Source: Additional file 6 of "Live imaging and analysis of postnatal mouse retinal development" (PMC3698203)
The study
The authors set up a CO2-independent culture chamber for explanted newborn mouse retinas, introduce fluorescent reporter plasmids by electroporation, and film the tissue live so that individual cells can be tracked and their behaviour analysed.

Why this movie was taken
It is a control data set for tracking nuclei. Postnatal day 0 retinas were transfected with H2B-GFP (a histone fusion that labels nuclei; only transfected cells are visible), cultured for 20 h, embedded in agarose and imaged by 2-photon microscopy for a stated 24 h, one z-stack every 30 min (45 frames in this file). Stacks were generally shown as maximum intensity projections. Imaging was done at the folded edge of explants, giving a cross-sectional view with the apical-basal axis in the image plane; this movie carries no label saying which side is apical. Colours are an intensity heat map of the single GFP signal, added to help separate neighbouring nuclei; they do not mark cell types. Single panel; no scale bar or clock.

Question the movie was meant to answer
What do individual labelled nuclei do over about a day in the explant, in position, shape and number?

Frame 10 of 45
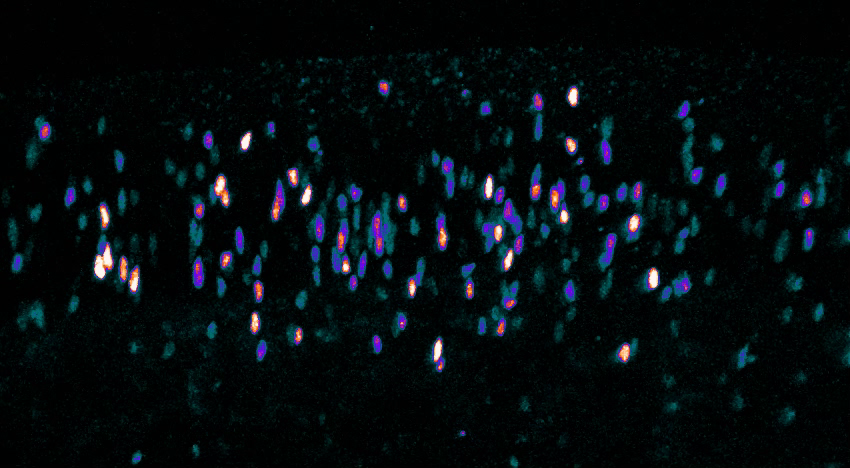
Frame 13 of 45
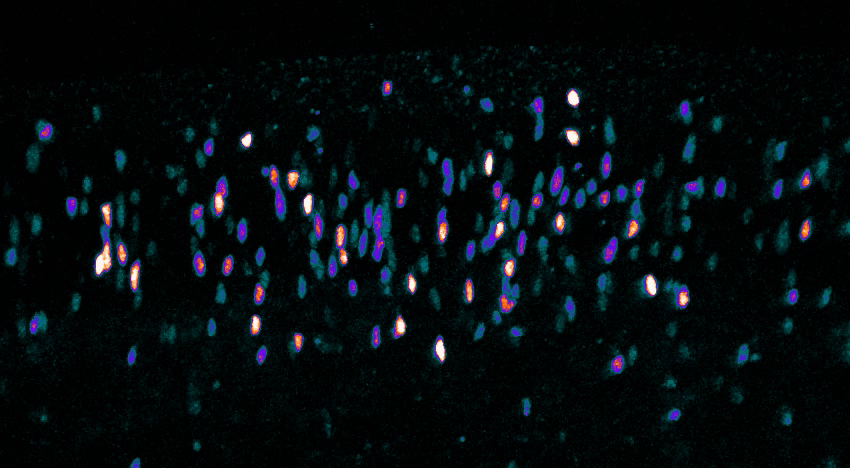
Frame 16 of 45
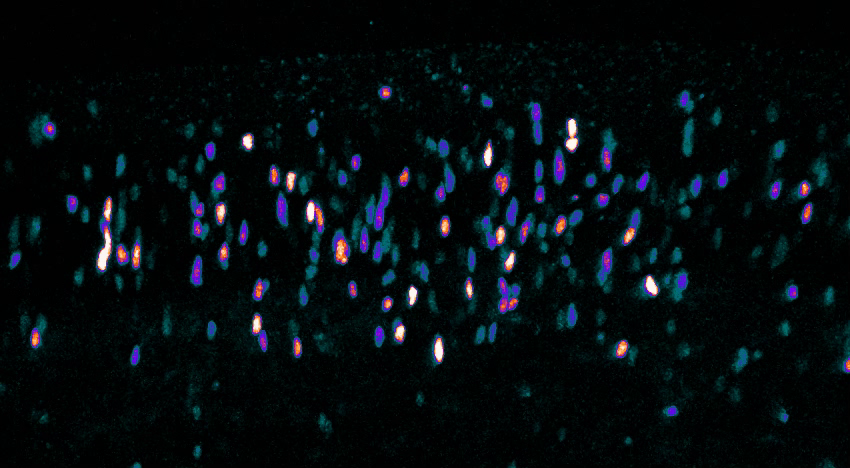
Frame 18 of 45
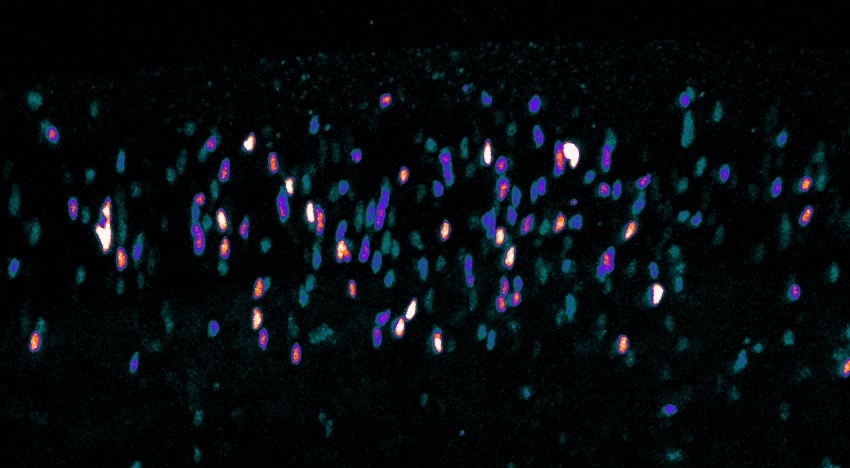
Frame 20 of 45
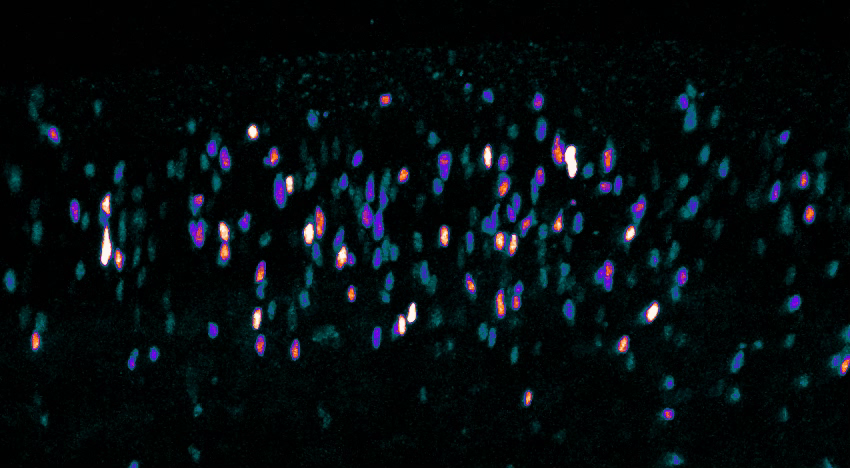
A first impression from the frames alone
A progenitor nucleus climbs slowly for many hours before mitosis, then one daughter returns within about an hour or so. Followed back through the sheets, this nucleus keeps nearly the same lateral position and rises with few reversals from mid-layer at about frame 9 to the edge at about frame 36, nominally 13 h, with a plateau around frames 26-32. A daughter covers much of that depth between frames 38 and 41. The usual account of interkinetic migration is a quick apical move in G2 and slower basal dispersal, so slow in and fast out looks reversed. It also stands apart from the rest of the film, where one step did not predict the next. A second bright nucleus on the left also seems to rise slowly over roughly frames 28-45 before compacting. Inference: some progenitors may have a persistent apical bias long before G2, or lie in a column being steadily displaced.

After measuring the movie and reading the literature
Slow nuclear climb, then fast return after division
In newborn mouse retina, one nucleus drifted towards the outer edge for about eight hours, paused, made a final three-hour climb and divided, and both daughters dropped back within about one and a half hours; other dividing nuclei show that neither the slow climb nor the fast return is a rule.

Two tests would decide the interpretation, 3D tracking and a cell-cycle reporter, and neither can be run on these files. Phase is therefore inferred throughout.

Retinal progenitors divide at the apical edge; their nuclei travel there before mitosis and leave afterwards. The first reader saw one nucleus climb for about 13 h and a daughter return in about an hour, and asked whether the usual fast-apical, slow-basal pattern was reversed.

The movement is real. In the raw grey copy (file 5) the nucleus sank slightly to frame 9, rose 94 px in 8 h, paused for 3.5 h, rose 56 px in the last 3 h with every step apical, and divided at frame 38. The bright pair touching it in frames 16-21 stays separable; overlap in frames 6-12 leaves the start less certain. The daughters carry about half the parent's signal each. One fell about 66 px in one 30 min step; the other fell 36 px in one step an hour later.

The reversal is not general. The full sequence holds for 1 of 4 nuclei followed in this movie. A non-dividing nucleus made a climb of about 77 px in 8 h and stayed put. Another dividing nucleus made most of its ascent in about 3 h. In file 4, a climb of about 7 h or more occurs in 1 of 3 marked nuclei, and a quick daughter return in 2 of 3. Slow candidate daughters also exist in the main movie.

Some measurements point the other way. The focal climb is about 4.4 SD of a shuffled walk (about 0.1 such nucleus expected in 157). The file 4 nuclei were strongly persistent over 4-6 h before mitosis (net/path 0.88-1.0), and two of the three largest automatic climbs preceded division. All these were chosen for ending at the edge and include the final approach. Neighbours did not rise with the focal nucleus as a group, but my surface-edge measure reached its limit at about frame 21, so some tissue contribution remains possible.

The parts are known. Early basal bursts are described in zebrafish retina and a fast first half hour in mouse cortex; in P0 mouse retina, stochastic movement precedes some directed apical runs. The source paper plots gradual multi-hour rises without comment in the parts read. What is left is one clear example with its daughters' timing, and a small chance of a lasting pre-G2 bias.

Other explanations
1. Lasting apical bias before G2 in some progenitors (about 18%). For: the items listed against above, and the left nucleus's slow rise. Against: the non-dividing climber, the plateau, linear population MSD, and selection by outcome.

2. Column displacement or tissue growth (about 5%). For: the surface estimate rose at least 15 px by frame 21 (at least 6 px of it within frames 9-21); later movement unmeasured because the search window was reached. Against: summed registration about 3 px; median rise of other tracks within 45 x 60 px was 1 px (frames 9-17, 13 tracks), 8 px (17-25, 9 tracks) and 0 px (32-37, 5 tracks), going both ways; these counts include the focal fragments.

3. Identity swap in the early climb (about 5%). For: overlap in frames 6-12 and mean intensity falling from 151 to 108 between frames 10 and 11. Against: continuity of size and lateral position.

4. The lower daughter is another nucleus entering the projection (<3%). Against: near-equal halves summing to the parent, and an empty site before.

5. Slowing by culture or laser. Not tested. Blue and green in file 4 climbed quickly under the same protocol.

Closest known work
Nearest: PMC6139133 (opened), P0 mouse retina slices with Fucci: directed apical G2 runs, some after a stochastic period assigned to late S; G1 nuclei erratic with net basal displacement. Same tissue and age. Left as new: one example of an 8 h net apical excursion plus pause before the final leg, and the timing of its two daughters.

PMC7538155 (opened): zebrafish retina, tracked over whole cycles; "early basal burst of speed" after birth and rapid apical migration before division. Same fast exit; other species.

PMC2791877 (opened): zebrafish retina; brief basal runs soon after division (18 um, about 40% of the epithelium), 5-30 min apical G2 runs, otherwise random walk.

PMC5931692 (opened): mouse cortex; daughters quick within the first 30 min, then slower; sisters depart sequentially.

PMC8356022 (opened): postnatal mouse photoreceptors; fast apical, slow basal; the opposite asymmetry, in postmitotic cells.

PMC11659106: search abstract only.

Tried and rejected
- "Slow in, fast out" as a rule: fails. File 4 blue took about 1.5 h from depth 385 to the edge and its daughter about 1.5 h back to 360. In the main movie one candidate daughter of the x about 446 nucleus took about 3.5 h to come down (its sister may have dropped quickly; identity unproven), and the dim x about 34 nucleus's candidate daughters moved only about 10-20 px in 1.5 h.
- Column displacement: not supported by neighbours.
- Surface-edge measure: reached its search limit from about frame 21, so it is not used to claim a flat surface later.
- Automatic linking of the focal track: broke into two pieces (frames 4-17 and 17-35), so the track was assembled by hand.
- Track 306 (x about 34): largest automatic climb, but dim with possible mislinks; not used as proof.
- Shuffle test: pools well-tracked, mostly slow nuclei and linking errors; indicative only.

